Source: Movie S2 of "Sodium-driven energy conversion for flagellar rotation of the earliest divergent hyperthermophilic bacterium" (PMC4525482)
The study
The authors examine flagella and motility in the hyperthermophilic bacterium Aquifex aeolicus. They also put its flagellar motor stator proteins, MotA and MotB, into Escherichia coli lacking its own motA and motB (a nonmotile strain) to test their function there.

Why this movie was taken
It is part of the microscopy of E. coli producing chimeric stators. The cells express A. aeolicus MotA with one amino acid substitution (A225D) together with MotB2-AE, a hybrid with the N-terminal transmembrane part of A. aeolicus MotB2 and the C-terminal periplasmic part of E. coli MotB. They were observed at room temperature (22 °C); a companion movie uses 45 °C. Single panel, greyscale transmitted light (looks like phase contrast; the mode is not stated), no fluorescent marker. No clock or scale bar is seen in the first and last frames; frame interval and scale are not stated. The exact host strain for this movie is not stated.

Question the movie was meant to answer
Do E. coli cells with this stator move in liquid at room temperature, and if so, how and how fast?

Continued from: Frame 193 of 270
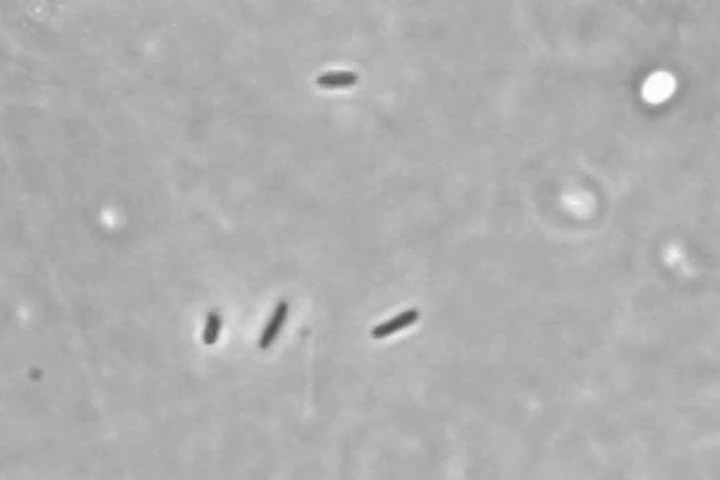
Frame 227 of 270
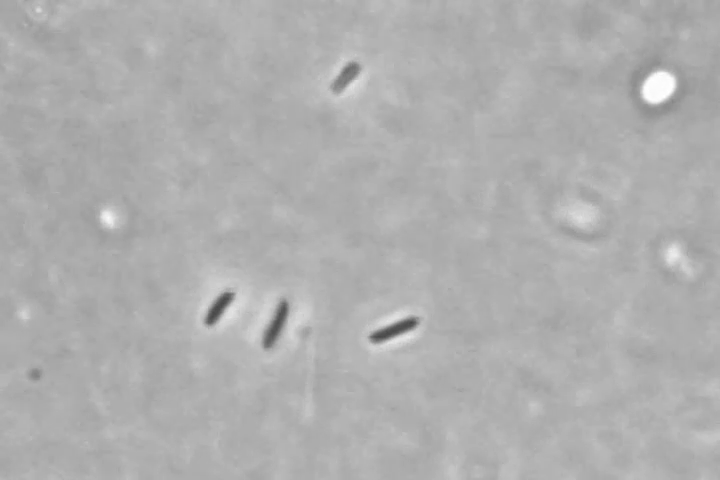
The mover still creeps the same general way, but more slowly, so weak and fluctuating thrust from the chimeric stator remains plausible. It gains about half a body length; at video rate that is about 0.4 body lengths per second. Its wobble continues but slows, from about five to about seven frames per swing, with swings of roughly 25–35 degrees, and the body lies flatter than before. A slower roll means that the flagella turn the body more slowly, either because motor torque has dropped or because drag has changed, for example nearer the glass. Its average heading turns about another 15–20 degrees in the same sense.

The uppermost cell turns about 45 degrees in one sense, then slips about a third of a body length roughly along its axis as it fades, probably leaving focus. That is comparable to the mover's pace but brief and without a regular wobble, so it is probably diffusion. The right-hand central cell swings out about 25 degrees and back with little travel, as Brownian rocking would. The left-hand one only rocks in place, still tethered.

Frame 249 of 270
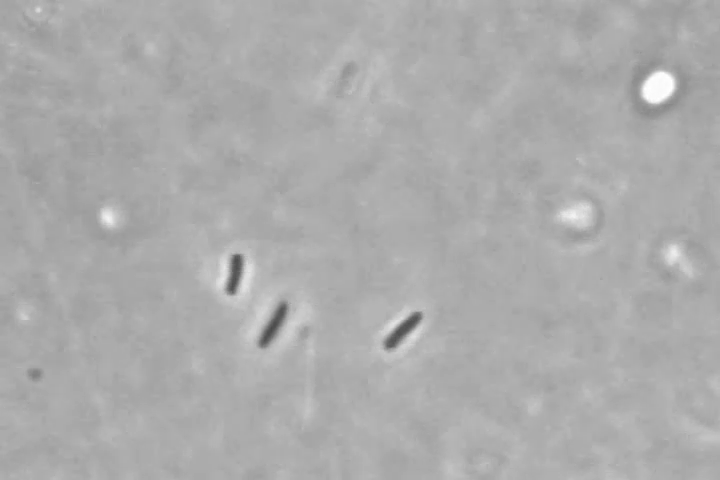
The mover now makes one of its clearest advances, which strengthens the case for slow propulsion by the chimeric stator. It gains nearly 0.9 of a body length toward the same leading end, close to its average heading, with progress spread across the interval. At video rate this is about 1.1 body lengths per second, so the earlier slowing was not a lasting loss of drive.

Its body swings out and back repeatedly by about 15–30 degrees, roughly every seven frames, around a nearly constant average heading. This fits a body rolling against an off-axis flagellum or bundle. The roll has not returned to its earlier five-frame rhythm although the cell is moving faster, so forward speed does not simply follow roll rate. Thrust probably also depends on how well the filaments are bundled and aligned with the body.

The uppermost cell fades further out of focus without lateral travel, so its earlier slip gains no support as swimming. The right-hand central cell turns about 20 degrees, mostly late, and shifts only about a sixth of its length; the left-hand one still only rocks in place, as a tethered cell would.

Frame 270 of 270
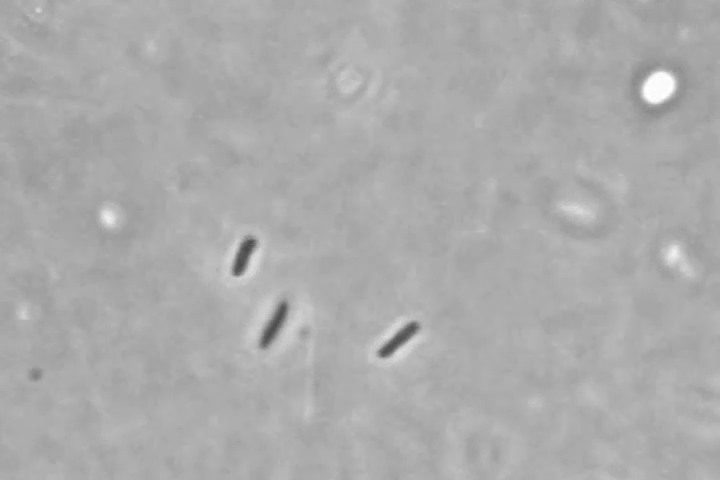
The mover ends the movie still creeping toward the same leading end, gaining about half a body length in an interrupted advance (about 0.6 body lengths per second at video rate). Its body keeps swinging about 25–35 degrees out and back, with peaks about seven frames apart, so the slow roll continues to the end.

The right-hand central cell slips about a fifth of its length nearly the opposite way, so common flow remains unlikely. The uppermost cell upends, the out-of-focus cell flattens, and the left-hand one stays tethered.

Summed over the movie, the mover's path reaches nearly seven body lengths, several times what diffusion should give at video rate, with more than forty wobbles along the way. Neither the other free cells nor the tethered one shows that rhythm. The chimeric stator therefore probably drives slow swimming at 22 °C, visibly in one cell only. The unstated frame interval and lack of a stator-less control here keep that conclusion provisional.

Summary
In E. coli, MotA-MotB units conduct ions across the inner membrane and push the rotor that turns each flagellum; here that torque must come from Aquifex MotA-A225D with the hybrid MotB2-AE. Flagella are unresolved, so body movement is the only readout. From the first frames the lowest rod creeps lengthwise toward one end, gaining about 0.7 of a body length by frame 21, and it keeps going to the end, with slower spells around frames 121–136 and 166–211. It finishes about 5.3 body lengths from its start along a curved path of nearly seven. Throughout, its body swings about 25 degrees out and back, every five to six frames until about frame 190 and every seven afterwards, as a body does when it rolls against turning flagella. The right-hand central and uppermost rods turn and tip without that rhythm and end about one body length away, close to diffusion over nine seconds if sampling was 30 frames per second. The left-hand central rod is probably tethered; it starts rocking by up to 15 degrees after frame 60. The chimeric stator probably gives one cell weak, fluctuating thrust.

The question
Largely answered for one cell: it swims slowly at 22 °C. Two signs agree. Its squared displacement grows almost as the square of time (exponent 1.8), as for directed motion, while its two free neighbours give about 1.1, as for diffusion. Its regular wobble resembles the known wobble of swimming E. coli, about 20 degrees in buffer, which is the projection of a helical path (PMC4938119). Neither sign needs the frame rate, and the cells' differing drifts argue against shared flow. At 30 frames per second, the average is about 0.6–0.75 body lengths per second, perhaps 1–2 µm/s, roughly a tenth or less of wild-type speed, with about 5.5 wobbles per second. True values are unknown without interval and scale. The other free cells show no convincing swimming. There is no stator-less control here, but the same stator pair supported soft-agar motility at 30 °C in a ΔmotAB strain (PMC4987623), and in Movie S4 at least two tethered cells carrying it rotate steadily in one direction.

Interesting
The mover's path bends persistently one way, clockwise in the image, through about 100 degrees. E. coli near a solid surface are known to circle clockwise because body and bundle counter-rotate (PMC4438609), so this may be near-surface swimming, though the viewing side is unstated and diffusion could also bend it. Confidence low to moderate. Track many cells near each surface and in bulk liquid.

The wobble slows from about 5.4 to 7 frames per swing, yet frames 227–249 include some of the fastest travel. Roll rate and thrust are therefore not locked together; filament bundling, distance to the glass or engaged stator number may change. The slowing is clear, its cause is a guess. In the 45 °C companion, one travelling cell wobbles about every 2.5–3.5 frames and covers about 1.5 times the path in image units, which suggests faster motors if scale and frame rate match. Label filaments and stators and record roll rate with speed across temperature.

Only one cell progresses clearly, and the tethered cell's rocking recurs roughly every 20 frames, only weakly distinguishable from chance. Cells may differ in assembled stators, flagella or proton motive force. Confidence low. Compare each cell's torque with its stator and filament numbers, alongside stator-less cells.

